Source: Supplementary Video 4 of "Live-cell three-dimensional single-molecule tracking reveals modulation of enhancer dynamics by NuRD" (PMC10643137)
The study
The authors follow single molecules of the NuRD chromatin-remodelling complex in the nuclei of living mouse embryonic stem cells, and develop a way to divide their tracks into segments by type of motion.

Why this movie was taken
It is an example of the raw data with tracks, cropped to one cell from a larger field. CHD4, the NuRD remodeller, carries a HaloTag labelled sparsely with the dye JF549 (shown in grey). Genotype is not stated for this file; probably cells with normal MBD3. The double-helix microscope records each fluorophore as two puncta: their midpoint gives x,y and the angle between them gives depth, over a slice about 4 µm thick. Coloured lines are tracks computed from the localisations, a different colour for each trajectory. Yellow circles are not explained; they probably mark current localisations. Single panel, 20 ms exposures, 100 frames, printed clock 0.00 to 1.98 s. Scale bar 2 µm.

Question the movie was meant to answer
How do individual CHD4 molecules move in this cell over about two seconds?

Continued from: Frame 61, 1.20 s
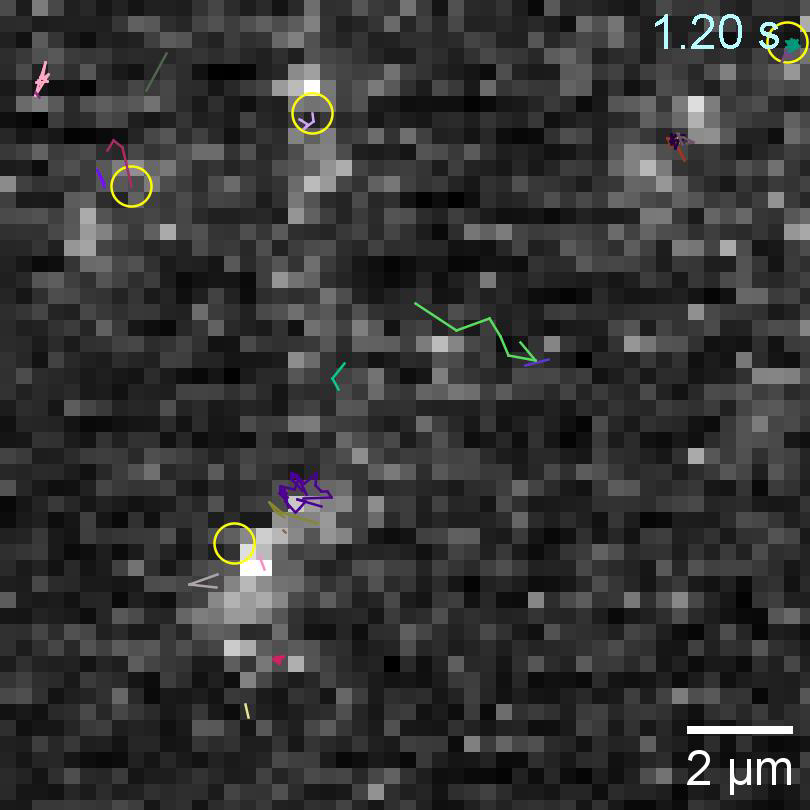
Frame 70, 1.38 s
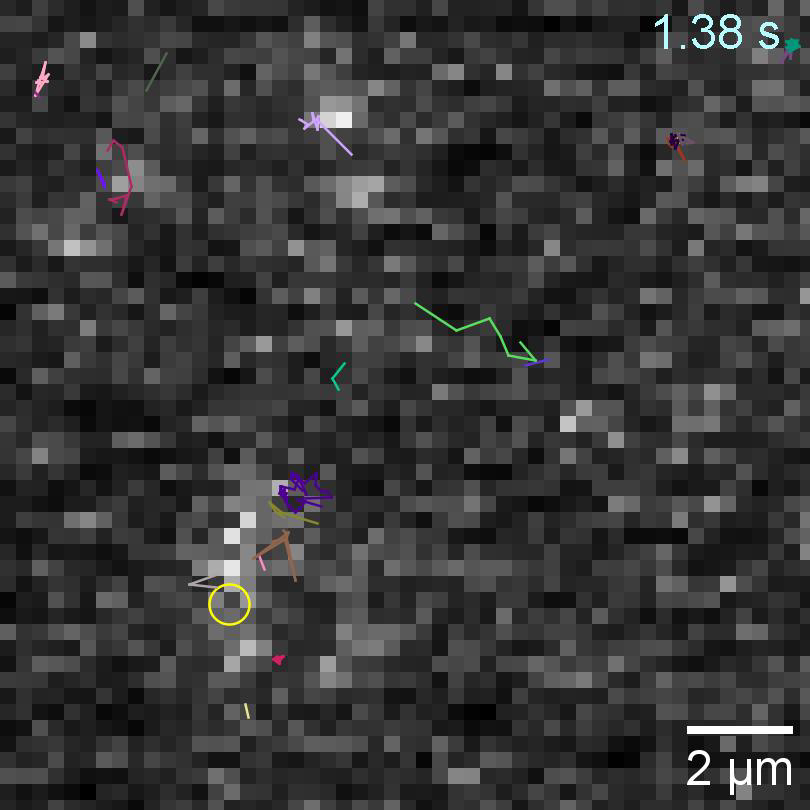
CHD4 at upper left did not leave the area after its 0.75 µm step and may have been recaptured. Detections from 1.26 to 1.36 s stay within about 0.4 µm of one another and about 0.6 µm of the 1.20 s position, with paired lobes still present. Such a hop followed by a quiet spell fits brief release and rebinding better than transport by chromatin.

At upper centre, CHD4 is almost unchanged until 1.34 s, then shifts by about 0.9 µm within at most 0.06 s. The midpoint of its lobes at 1.38 s still matches the new position, which argues against a single localisation error. Release is the most natural reading, though a different molecule is possible.

At upper right, CHD4 loses its light in one frame, between 1.20 and 1.22 s, after about 1.1 s at one site. Bleaching is likely, though blinking or unbinding remains possible. The confined molecule at the corner vanishes at almost the same moment, by chance or through some shared local cause.

Left of centre, a detection returns repeatedly to one spot, within about 0.2 µm from 1.18 to 1.34 s, so one CHD4 there is probably bound. Others lie up to 0.9 µm away amid merged puncta, favouring mispaired lobes over diffusion.

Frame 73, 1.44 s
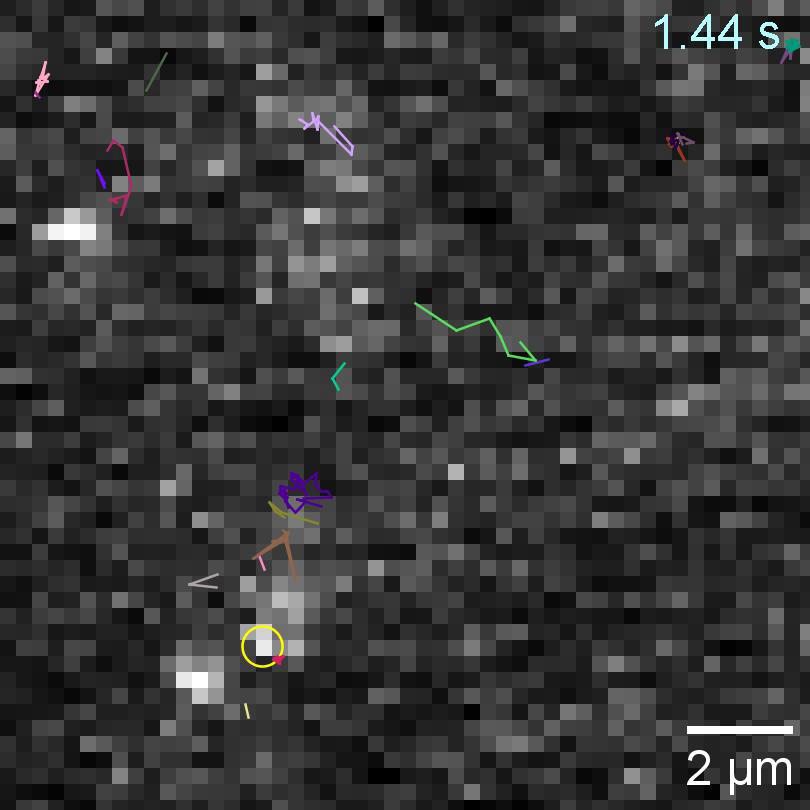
CHD4 at upper centre holds its new position for a moment after leaving the old one. After its 0.9 µm shift, detections at 1.40 and 1.42 s differ by only about 0.2 µm, so the move was real rather than a single bad localisation, and CHD4 is probably either rebound or loosely tethered. A track segment now points about 0.5 µm back toward the original cluster, but it has no circle. Here, as at 1.38 s, the overlay draws links across missed frames before the next detection, so this segment does not show where CHD4 is at 1.44 s. The lobes fade into diffuse patches, through a depth change, faster motion or blinking.

At upper left, the 1.42 s detection falls within the recent cluster, matching paired lobes at 1.40 s; one lobe stays bright, supporting continued binding.

Left of centre, puncta vanish from around the original CHD4 site by 1.42 s, while a separate pair persists below. Bleaching, blinking or departure of one molecule is possible. The 1.44 s detection fits that lower pair, about 0.4 µm from the early lower-left site. This could be that CHD4 re-detected, or a different molecule.

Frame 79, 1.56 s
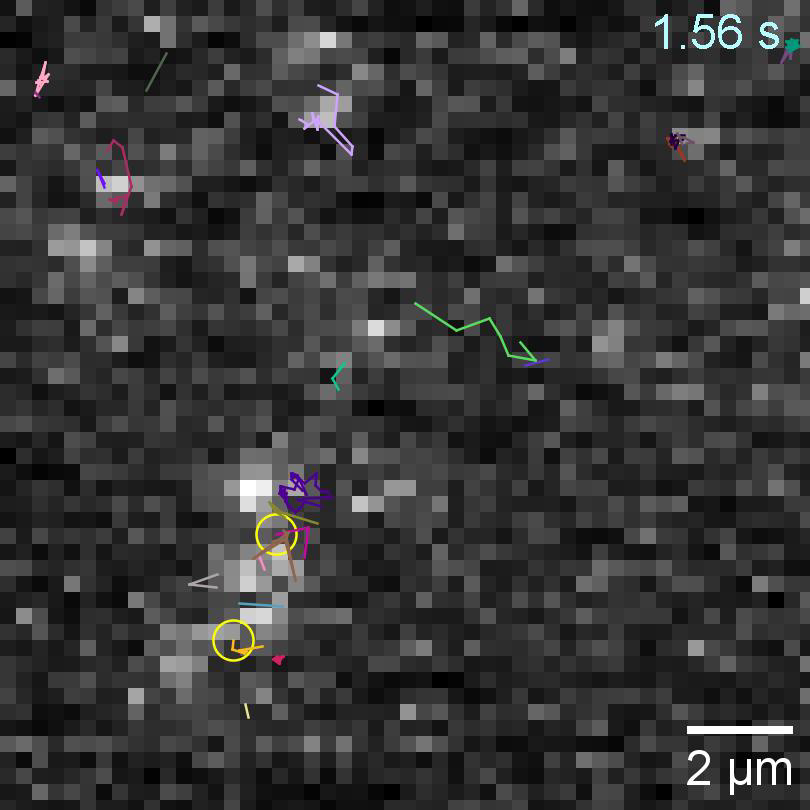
CHD4 at upper centre now behaves as a mobile molecule, probably diffusing slowly. After a detection at 1.48 s it is found about 0.6 µm away at 1.52 s, then another 0.4 µm away at 1.54 s, which widens its explored area to about 1.4 µm, more than chromatin motion could give in this time. Clear paired lobes at 1.50 and 1.52 s support this shift.

Near the early lower-left site, CHD4 takes one step of about 0.45 µm, then stays within roughly 0.3 µm through 1.56 s, as expected for chromatin-bound motion. This cluster lies 0.6 to 0.9 µm from the early track, so another molecule bound nearby is at least as likely as the early one blinking back on.

Left of centre, puncta return and detections appear about 0.7 µm from the original CHD4 cluster, favouring blinking, depth change or a new arrival over bleaching. Their 0.6 µm scatter, and the separate short track below, may reflect mispaired lobes. At upper left, CHD4 is detected once more within its recent cluster at 1.48 s; dim puncta remain nearby.

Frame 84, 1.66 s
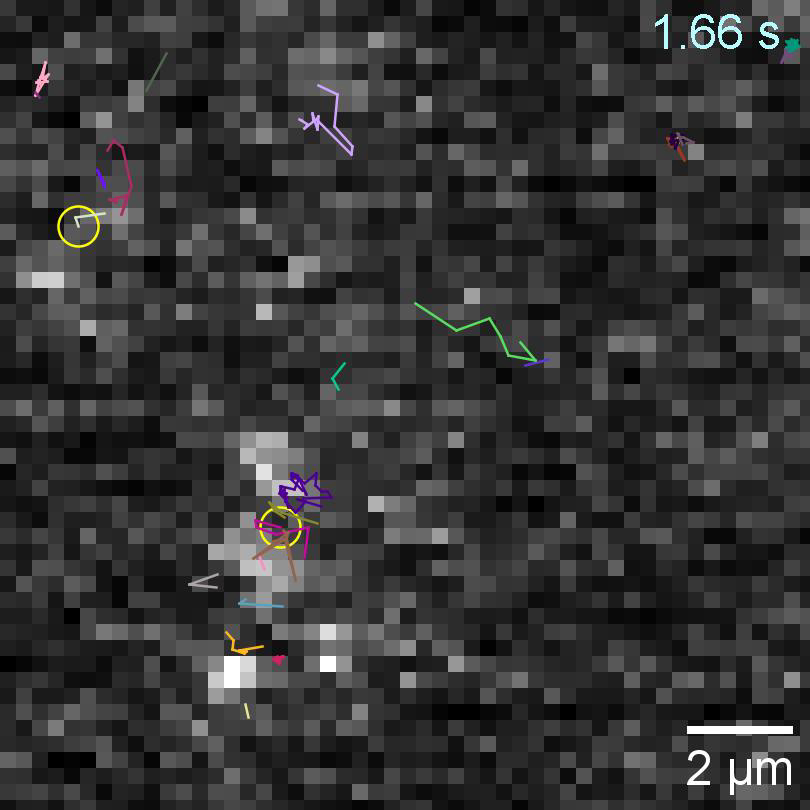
CHD4 at upper left moves again after its quiet spell. New detections from 1.58 s shift about 0.55 µm by 1.64 s, then only about 0.2 µm. The midpoints of its paired lobes follow this shift, so it is probably real. It ends only about 0.9 µm from where it was first found near 0.96 s, so CHD4 has not travelled freely, yet it moves too fast for chromatin alone. Short binding events separated by brief slow diffusion would fit, as would a different molecule.

Left of centre, CHD4 detections now stay within about 0.5 µm, as expected for confined motion. Just below, the detection jumps about 0.6 µm by 1.60 s to a site midway between this molecule's lower punctum and the next lobe down, so mispaired lobes are likelier than movement.

By 1.66 s, two bright lobes flank the early lower-left site, suggesting that CHD4 blinked back on or another molecule arrived there. At upper centre, CHD4 goes undetected and its lobes fade, through release, blinking, bleaching or a depth change.

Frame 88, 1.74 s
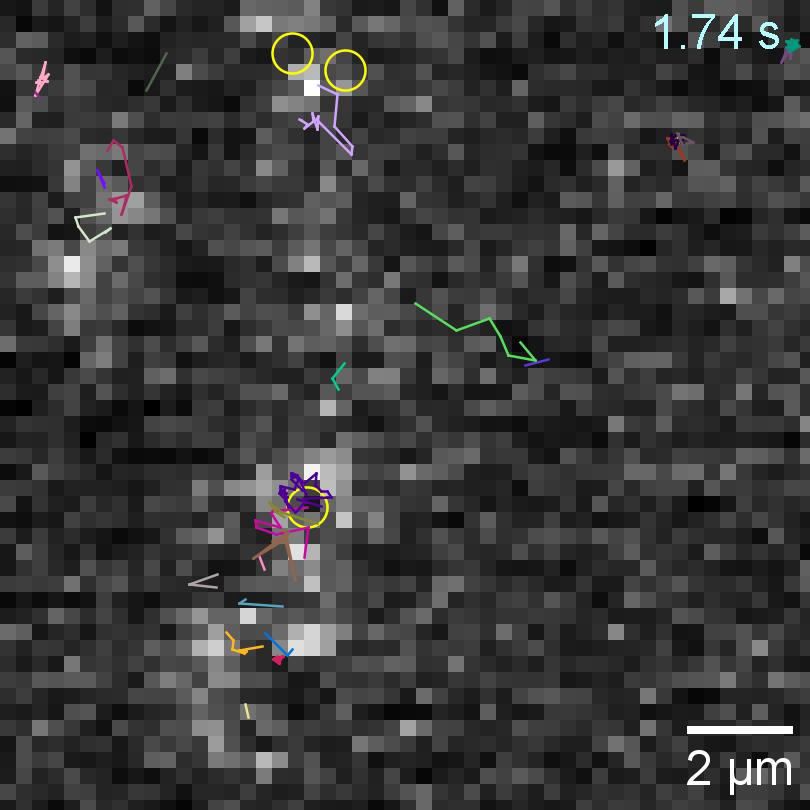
CHD4 near the early lower-left site again behaves as if bound: detections at 1.70 and 1.72 s lie within about 0.35 µm of the first track. This is compatible with the same molecule blinking back on, though another could occupy that site. The track also shows a further segment of about 0.55 µm, but no circle accompanies it; because the overlay draws links across missed frames early, it is not evidence of a step yet, and release is unproven.

Left of centre, CHD4 barely moves from 1.68 to 1.70 s, then reappears by 1.74 s about 0.65 µm away, back at the edge of the original cluster. Clear lobes from 1.72 s support the new position. Two neighbours alternately visible, or one molecule briefly released and recaptured, could explain this better than moving chromatin.

At upper left, CHD4 continues in steps of about 0.35 to 0.45 µm within its small area, and its lobes persist.

At upper centre, two detections return within about 0.8 µm of the last position, making bleaching there less likely. They lie about 1 µm apart around one bright punctum, so one may be mispaired.

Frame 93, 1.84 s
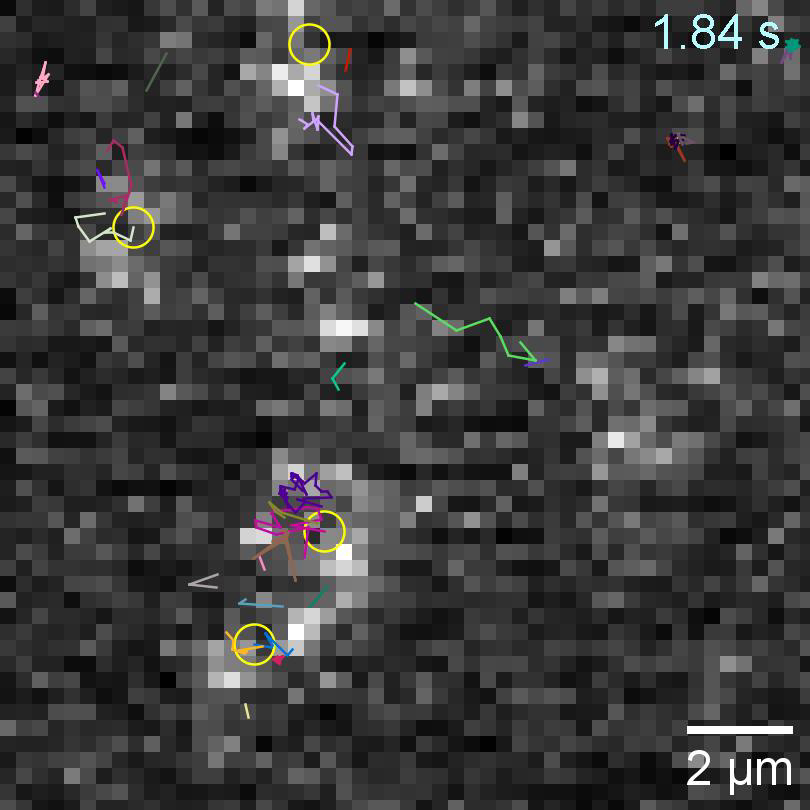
CHD4 near the early lower-left site is held more steadily than before: detections from 1.76 to 1.84 s stay within about 0.35 µm, with clear lobes on either side. It therefore shifted about 0.5 µm after 1.72 s without leaving, and bound motion fits best.

At upper left, CHD4 drifts about 0.5 µm from 1.76 to 1.84 s in short steps. This is farther than chromatin usually moves in so short a time, so it is probably only loosely or intermittently held.

Left of centre, CHD4 stays within about 0.3 µm to 1.78 s. The detection more than 1 µm away at 1.80 s is lost by 1.82 s, when CHD4 is found back near its old area, so that jump and the short track below are probably mispaired lobes from two neighbouring molecules.

At upper centre, CHD4 returns at 1.84 s between two bright lobes after a gap, about 0.8 µm from its last detection, so it remains mobile or loosely tethered.

Right of centre, diffuse puncta appear without being localised, possibly a fast or out-of-focus CHD4 that the tracks miss.

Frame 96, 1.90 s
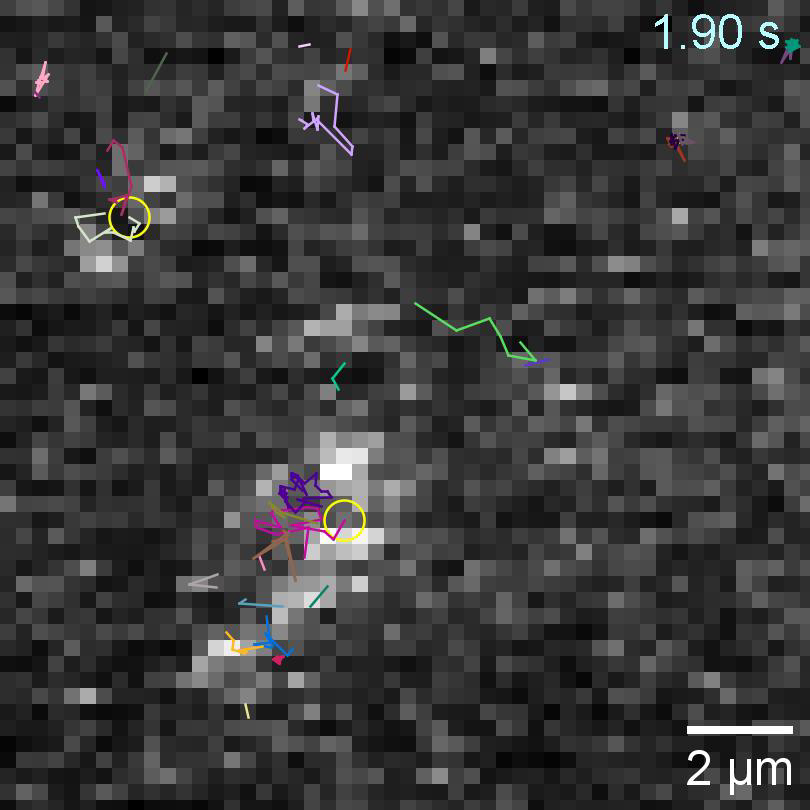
CHD4 at upper left is now the steadiest molecule: from 1.84 to 1.90 s it moves only about 0.1 to 0.2 µm per frame between clear paired lobes, as expected for a spell of chromatin binding.

Left of centre, CHD4 scatters into three detections at 1.86 s, each about 1 µm from the last position. Each lies midway between puncta already visible at 1.84 s, two of them sharing the lower lobe, so these are almost certainly mispaired lobes. By 1.88 s it is back within about 0.25 µm, then shifts about 0.4 µm as light from this neighbourhood jumps by about half within one frame. That is roughly the light of one more molecule, so a second CHD4 has probably arrived, come into focus or switched on, and the shift may come from pairing its lobes with the first molecule's.

Near the early lower-left site, CHD4 has no circle after 1.86 s, yet two lobes flank the site at 1.90 s, supporting continued binding.

At upper centre, CHD4 moves about 0.2 µm, then fades by 1.90 s, through release, blinking, bleaching or a depth change. Right of centre, the unlocalised puncta hardly moved at 1.86 s before fading, so a slow, out-of-focus molecule or background now seems likelier than a fast one.

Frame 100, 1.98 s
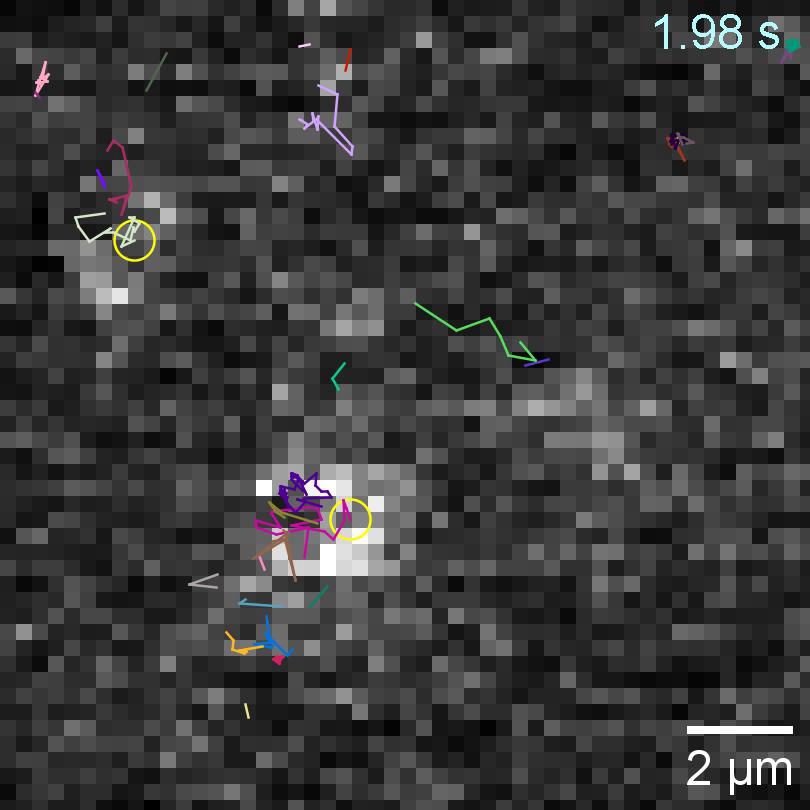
CHD4 molecules still visible at the end mostly stay local, but they now overlap left of centre. There the light has remained about one and a half times its earlier level since 1.90 s, and by 1.98 s several bright lobes crowd one patch, so at least two CHD4 molecules probably lie within about 1 µm. Three detections from 1.92 to 1.98 s stay within about 0.4 µm, which suits bound molecules, but single positions are unreliable among shared lobes.

At upper left, CHD4 shifts about 0.6 µm across a missed frame, then 0.3 µm partly back, so it is less steady than I judged: loosely held, or slowly diffusing between brief stops.

Near the early lower-left site, CHD4 is detected once more about 0.5 µm from its recent cluster, toward the crowded patch, then its lobes fade. It may have left its site and joined that patch, but blinking, bleaching or a depth change would look the same.

Right of centre, clear paired lobes appear in nearly one place from 1.92 to 1.96 s and yield one localisation. This weakens my background reading and suggests a slow or briefly bound molecule.

Over about two seconds, confined motion of varying looseness dominates, with one clear roaming episode. Missed and mispaired detections blur the transitions, and fast CHD4 is probably undercounted.

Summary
CHD4, the remodelling motor of NuRD, must find nucleosomes by diffusing through the nucleoplasm. Once bound, it moves with its chromatin fibre. The sparse labelling shows only a few molecules. One clearly roamed from 0.20 to 0.34 s, taking 0.4–0.9 µm steps and ending about 2 µm from its start, probably by free diffusion; its light had lingered within about 1 µm since the movie began. Several others were tightly confined. CHD4 at upper right and at the adjacent corner kept to sites with a typical spread of 0.12–0.15 µm for over a second, until both vanished near 1.20 s. The early lower-left molecule spread only 0.07 µm before its loss by 0.30 s. A molecule at the far upper-left edge also stayed local to 0.50 s. Left of centre, CHD4 was loose, then tight from about 0.48 to 0.74 s, then loose again, partly through mispaired lobes; a second molecule probably overlapped it from 1.90 s. At upper centre, CHD4 was confined from 1.06 to 1.34 s, shifted about 0.9 µm by 1.40 s, then stayed mobile. At upper left, it moved in hops and pauses over about 2 µm from 0.96 to 1.98 s. Near the lower-left site, CHD4 was detected again from about 1.44 s. Losses could be blinking, bleaching, depth changes or release.

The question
Partly answered. Some CHD4 molecules stayed as confined as chromatin-bound molecules should, one diffused over micrometres, and others were intermediate. The printed tracks at 0.88 s show the contrast best: the tight upper-right cluster, the looser one left of centre and the extended roaming path. The upper-centre track at 1.66 s shows tight confinement giving way to greater mobility, probably a real change of state. Earlier work found about half of CHD4 in stem cells moving like histones and the rest at about 0.65 µm²/s (PMC4942838). This one cell cannot give bound fractions or residence times, because tracks break, lobes mispair, depth is not displayed and fast molecules are easily missed.

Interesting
1. Confinement differs between molecules: squared displacement shows no sustained rise at the corner and upper right, but reaches about 0.5 µm² within 0.16 s at upper left. In this study's enhancer movie a labelled locus covers only about 0.6 µm in 100 s, so mobile chromatin alone is a poor explanation. Brief release and rebinding, or slow diffusion, is likelier; yeast remodellers switch often between bound and free states (PMC8352589). Moderate-to-low confidence, since mispaired lobes add error. Fixed-cell tracking, and histone H2B tracked alongside CHD4, would test it.

2. CHD4 reappears near the early lower-left site after more than a second: first 0.6–0.9 µm away, then at 1.70–1.72 s within about 0.35 µm of the first track. This could be one blinking molecule, or a site that repeatedly recruits CHD4. Low confidence. Fixed-cell blinking statistics and two-dye labelling of CHD4 would distinguish them.

3. Upper-centre CHD4 came into view within one frame near 0.96 s, stayed put to 1.34 s, then loosened without clearly leaving. It might be binding, then hopping between nearby sites. Low confidence from one track. Compare switching rates in ATPase-dead CHD4 and MBD3-null cells, using 3D tracks and many cells.

